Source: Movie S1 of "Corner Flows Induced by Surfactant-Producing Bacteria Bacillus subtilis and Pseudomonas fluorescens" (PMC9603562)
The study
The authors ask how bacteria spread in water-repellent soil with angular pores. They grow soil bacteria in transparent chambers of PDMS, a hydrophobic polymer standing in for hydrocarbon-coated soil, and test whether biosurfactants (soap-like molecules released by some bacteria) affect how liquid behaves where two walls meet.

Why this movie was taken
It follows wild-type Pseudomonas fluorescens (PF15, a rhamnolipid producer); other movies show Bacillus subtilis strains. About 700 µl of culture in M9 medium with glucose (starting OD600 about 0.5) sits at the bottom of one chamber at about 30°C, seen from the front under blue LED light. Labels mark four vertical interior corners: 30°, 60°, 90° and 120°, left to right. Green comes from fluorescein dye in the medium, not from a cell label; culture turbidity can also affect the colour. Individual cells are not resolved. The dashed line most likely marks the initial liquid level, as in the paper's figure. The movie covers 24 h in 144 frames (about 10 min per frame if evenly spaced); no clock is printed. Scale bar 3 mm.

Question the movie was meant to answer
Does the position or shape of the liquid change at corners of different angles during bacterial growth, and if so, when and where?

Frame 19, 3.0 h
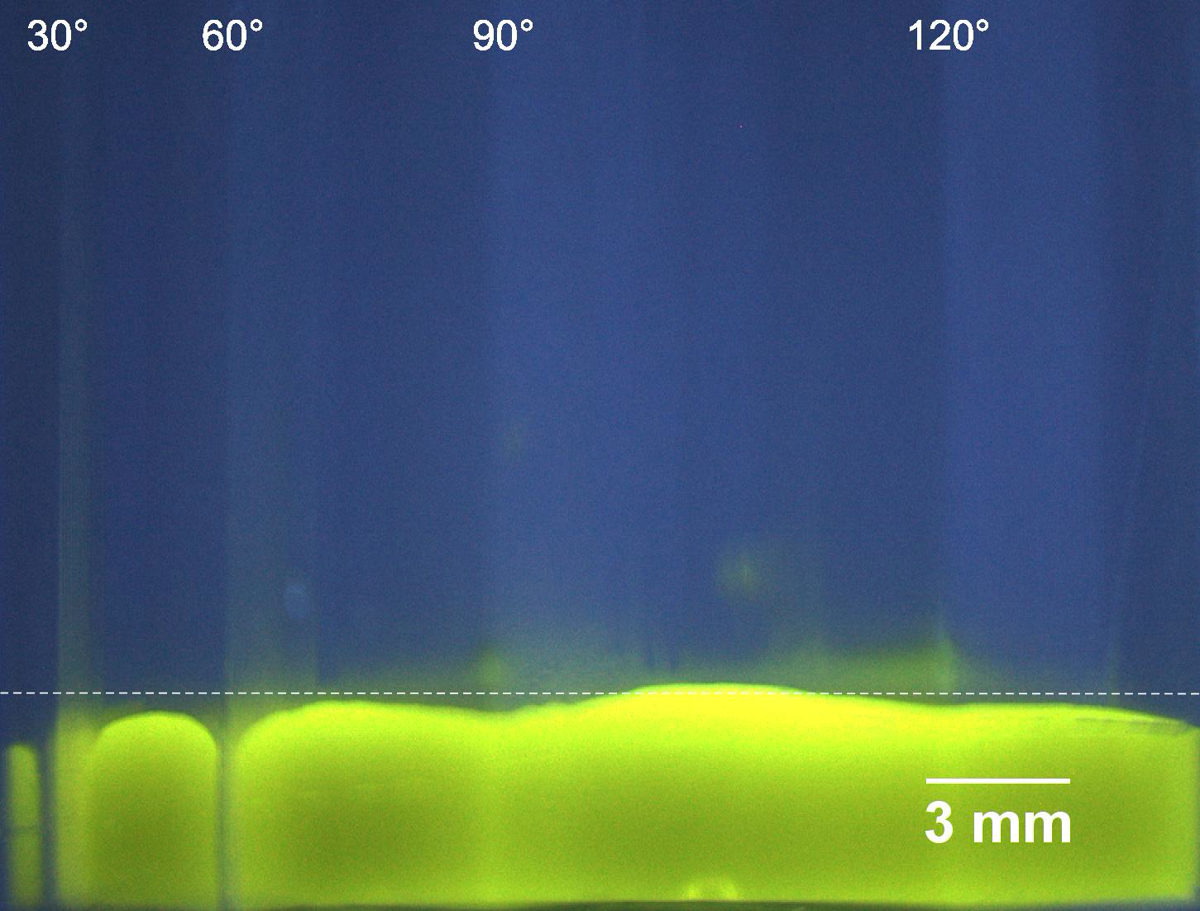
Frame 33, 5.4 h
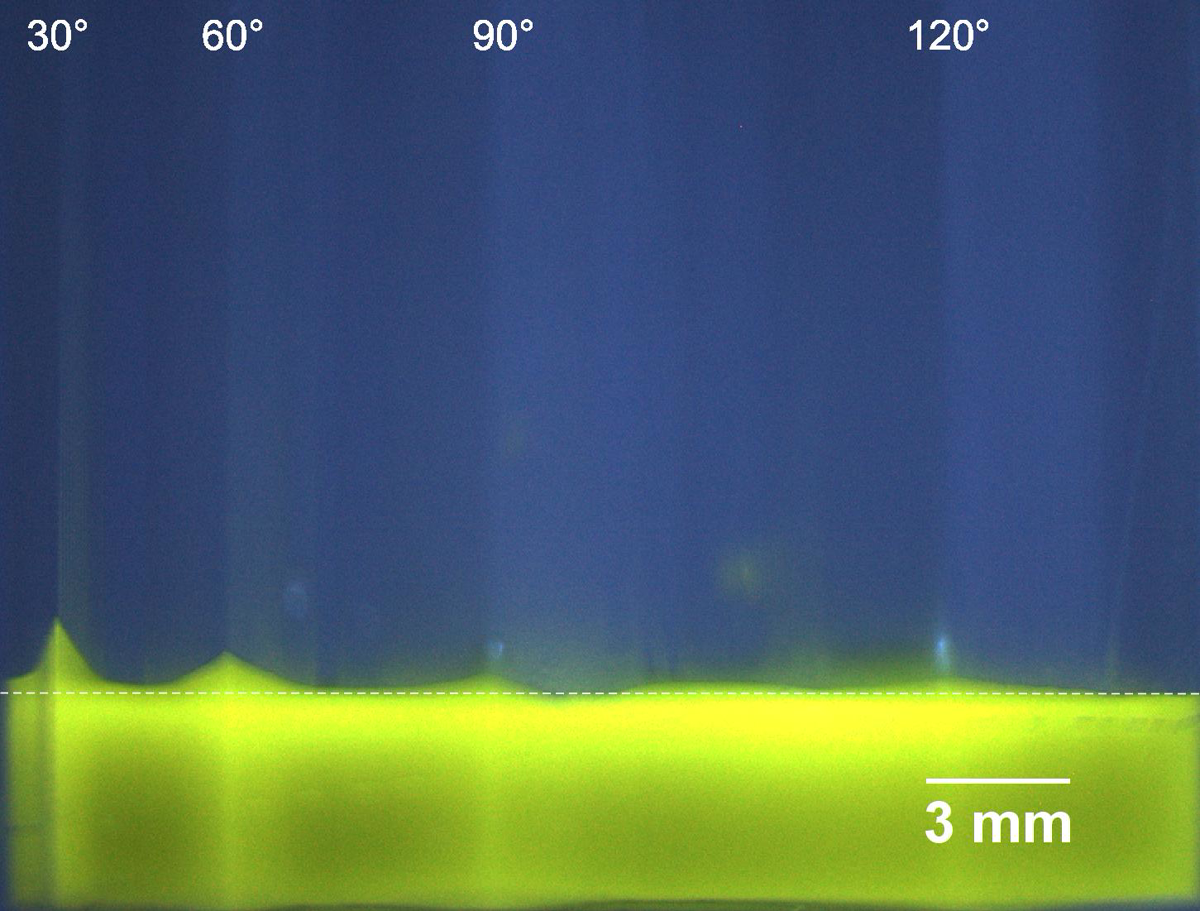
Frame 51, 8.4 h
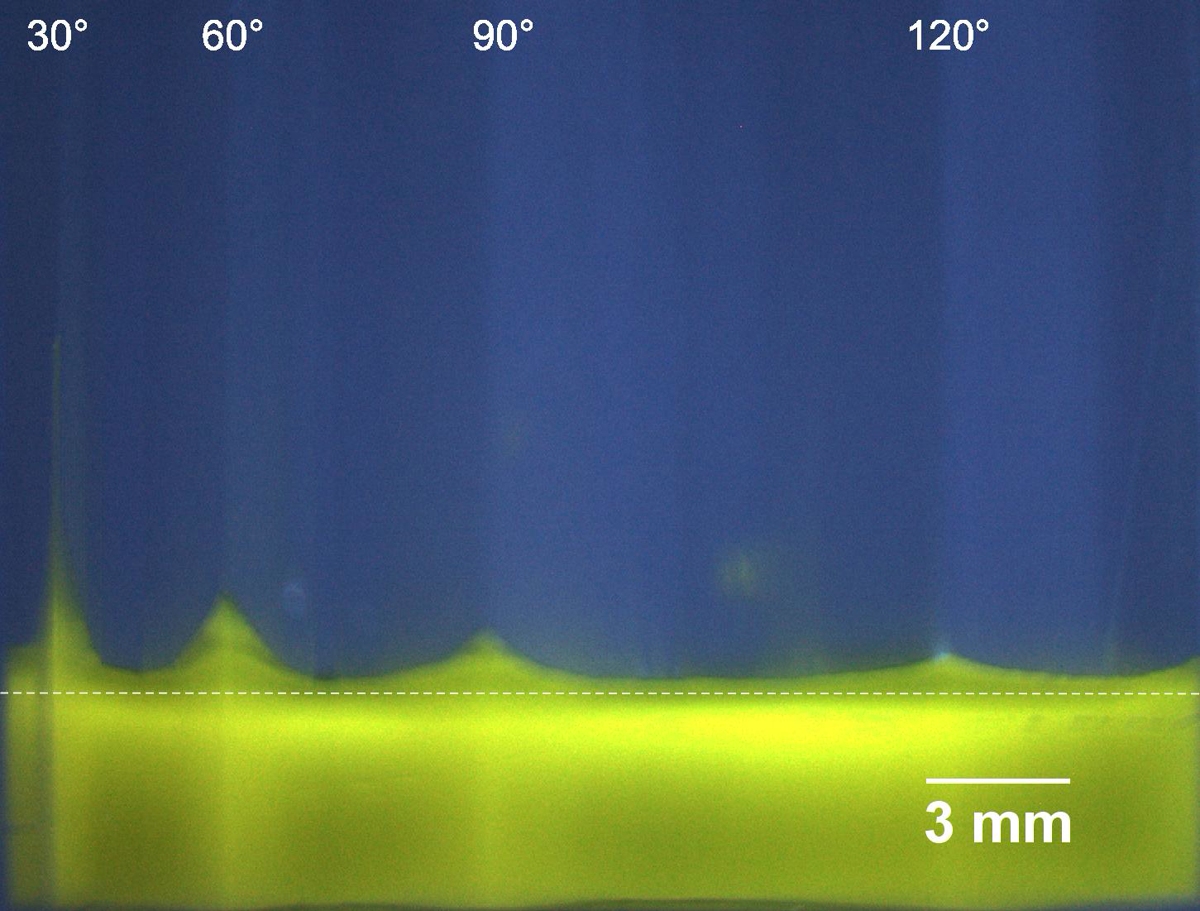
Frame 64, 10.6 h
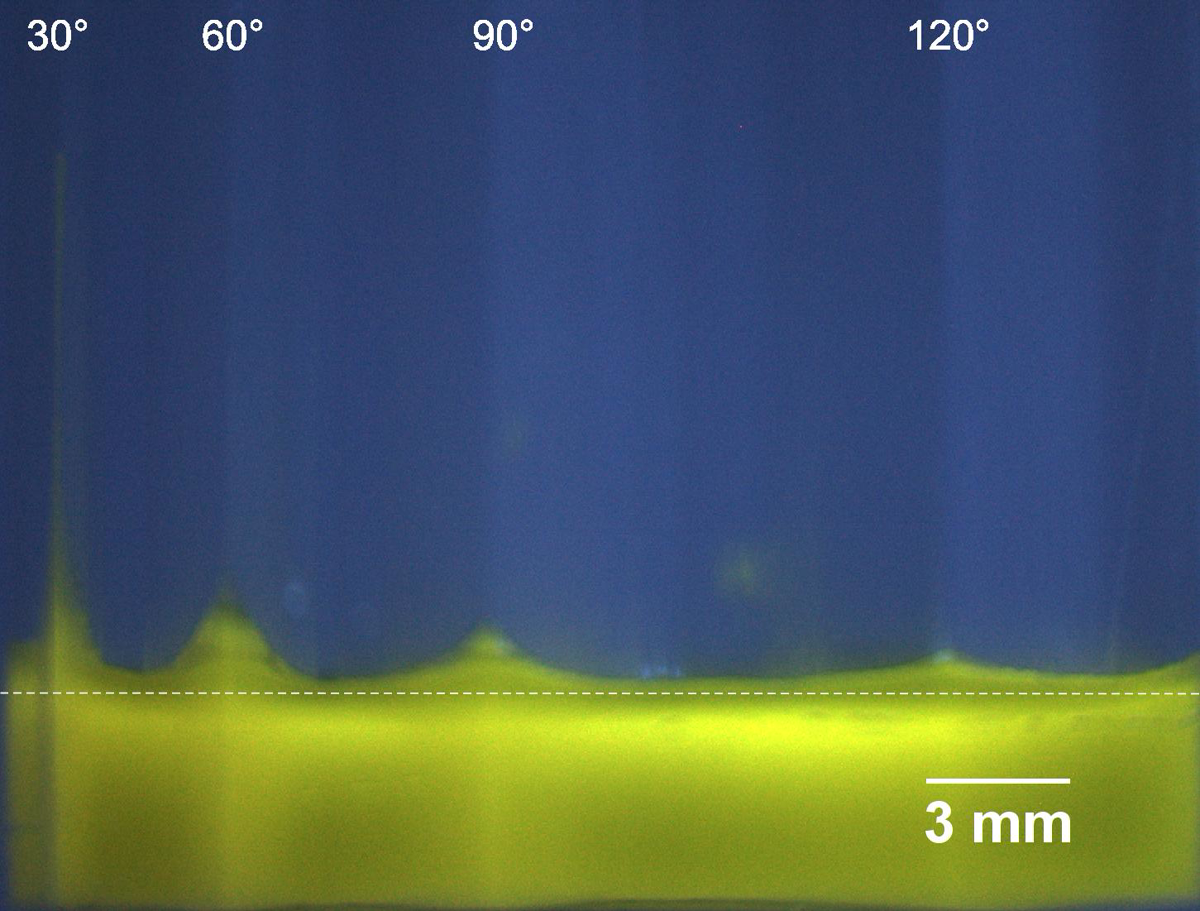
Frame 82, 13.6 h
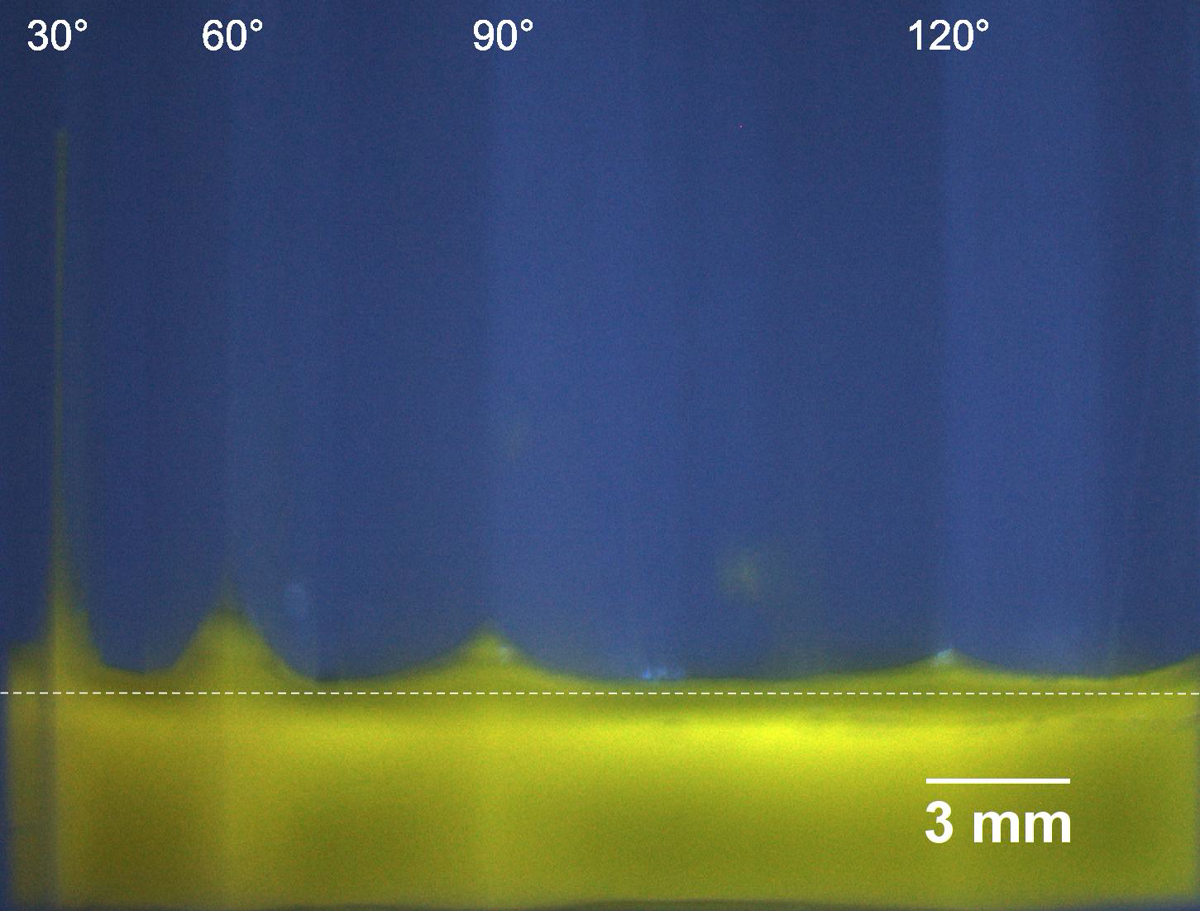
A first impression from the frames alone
The second filament burst, the 60° spike and the dye's spectral shift occur in the same window. Seen: between about 8.4 and 10.6 h the 30° filament surges again (earlier measurements put the fastest part at 9.1-9.9 h), a faint spike starts from the broad 60° peak, and the pool's emission dims and shifts to longer wavelengths. A tip slipping from a local pinning site would not by itself explain a simultaneous change at 60°, so a second culture-wide improvement in wetting is worth testing. Established: rhamnolipids carry a carboxylate whose charge, and hence surface packing, depends on pH, and fluorescein emission weakens in acid. Inference: acidification by the growing cells might improve wetting by protonating existing surfactant, without new secretion. Other possibilities are a second phase of secretion, a different congener, or coincidence. The dye shift is gradual and not specific.

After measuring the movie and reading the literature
Liquid climbs corner in bursts; cause untested
In one culture of a soap-making bacterium, liquid climbs a sharp corner in two bursts and a faint tip in a wider corner grows fastest during the second, but the colour change is gradual and is even larger in a mutant that never climbs, so it gives no reason to blame acid.

What would settle the cause was not measured: pH, surfactant and wetting inside the chamber, and replicate timing. Only one P. fluorescens movie exists. What follows separates what is seen from what is untested.

Seen, in that one movie: the liquid thread in the 30° corner surges twice, at about 3.8 mm/h near 6.9 h and 3.1 mm/h near 9.3 h, with a near-stall at 0.8 mm/h between (by eye). A faint spike at 60° grows fastest within about 20 minutes of the second surge in three of four height bands. So the first reader's timing holds better than I first judged. It is not tight coupling: the spike keeps growing for hours, its overall correlation with 30° speed is about 0.2, and the outer contour climbed mostly beforehand. At 90°, three of four bands stay flat and one rises slightly.

The colour part fails. Red-to-green ratio rises smoothly; its rate falls during the surge, and only 14% of the rise lies in the window. Green dimming does strengthen near frame 52, but persists for hours. The surfactin mutant changes colour more and never climbs, and the authors ascribe colour to turbidity. Colour is therefore no evidence of acid acting on wetting; acid itself remains unmeasured. One opened study found acidified rhamnolipid broth had slightly higher surface tension, in another species.

Uneven climbing is ordinary here: all three climbing movies show it and Fig 3B plots it. Smooth accumulation of surfactant could produce most of the pattern. Corners have different thresholds, 75° for 30° corners and 60° for 60° corners; measured contact angle falls steadily; and purified rhamnolipid stands at 8.0 or 12.6 mm depending on concentration, near the slow stretch and final height here. The corner walls have ridges that might make the tip wait, but I could not show this: thinning behind the tip appears in two of six bursts, and movies share no pause height.

A second culture-wide push remains possible, about 22-24%: besides the 60° timing, 30° and 50° surges in Movie S4 overlap with a lag near 1 h, although its 60° corner shows none. 

The nearest opened paper is the source itself. What is left as new is small: two bursts in one P. fluorescens culture, the second coinciding with 60° spike growth. Separately, Movie S1 starts three to four hours before Fig 3A, the panel its caption names.

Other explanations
(a) Second secretion phase or congener change, culture-wide: ~24%. For: near-coincident 30° and 60° peak rates (3 of 4 bands); S4 overlap; surface tension falls faster after 10 h (Fig 5A). Against: 60° growth outlasts the burst by hours; S4 60° shows no burst; no second contact-angle drop in Fig 5A (sparse, shaken tubes). Untested in the chamber.
(b) Acidification protonating existing rhamnolipid: ~4%. For: rhamnolipid carboxylates protonate in acid (stated in PMC9227327); green dimming does strengthen near frame 52; colour rate correlates 0.42 with tip speed. Against: R/G rate falls during the burst; the mutant shifts more without climbing; authors attribute colour to turbidity (Fig S1); lowering broth pH 8 to 5 raised surface tension 34.8 to 36.7 mN/m, in another species and without PDMS. The mutant comparison rules out colour as evidence of wetting, not acid itself; pH was never measured.
(c) Purely local pinning and release at 30°, 60° timing a coincidence: contained within the best explanation; not separable here.
(d) Tracking, flicker or splice artefact: ~3%; the tip is seen directly at successive heights.
(e) Evaporation, humidity, temperature: ~5%; the haze at frames ~31-47 overlaps the first burst, not the second; a small late change at 90° is unexplained.
The remaining ~4% is unassigned.

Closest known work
PMC9603562 (source, opened) is the nearest: stepwise track (Fig 3B), 60° rise and colour change are already there. Left as new: two bursts in one P. fluorescens movie, the second within 20 min of the fastest 60° growth; n=1. PMC9227327 (opened, selected passages): pH effect on rhamnolipid broth; its direction opposes the acid idea, but it is P. aeruginosa without PDMS. PMC4667246 and PMC10269432 (search abstracts only, not opened): contact-line stick-slip of evaporating drops on structured surfaces; similar jumps, but evaporation and no bacteria. PMC6076405 (abstract only): P. fluorescens BD5 makes a lipopeptide surfactant. Yang et al. 2021 PNAS (P. aeruginosa corner flow) is cited by the source but was not found by the searches and not read.

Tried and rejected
A simple threshold climbing from below lost the thin thread and gave false heights; replaced by a noise-scaled front. An early S2 speed peak near frame 3 and S4's near frame 12 are start-up effects, not counted. Thinning behind the tip as a general sign of local release: rejected, 2 of 6 bursts. A common pinning height: not found. My first reading that the 60° spike had no peak in the window was wrong: its growth rate peaks at frames 57-59 in 3 of 4 bands. Flicker as the source of the dimming step: normalising did not remove it. The first 90° column lay at the edge of its search range; it was repeated at x=490, set by eye.

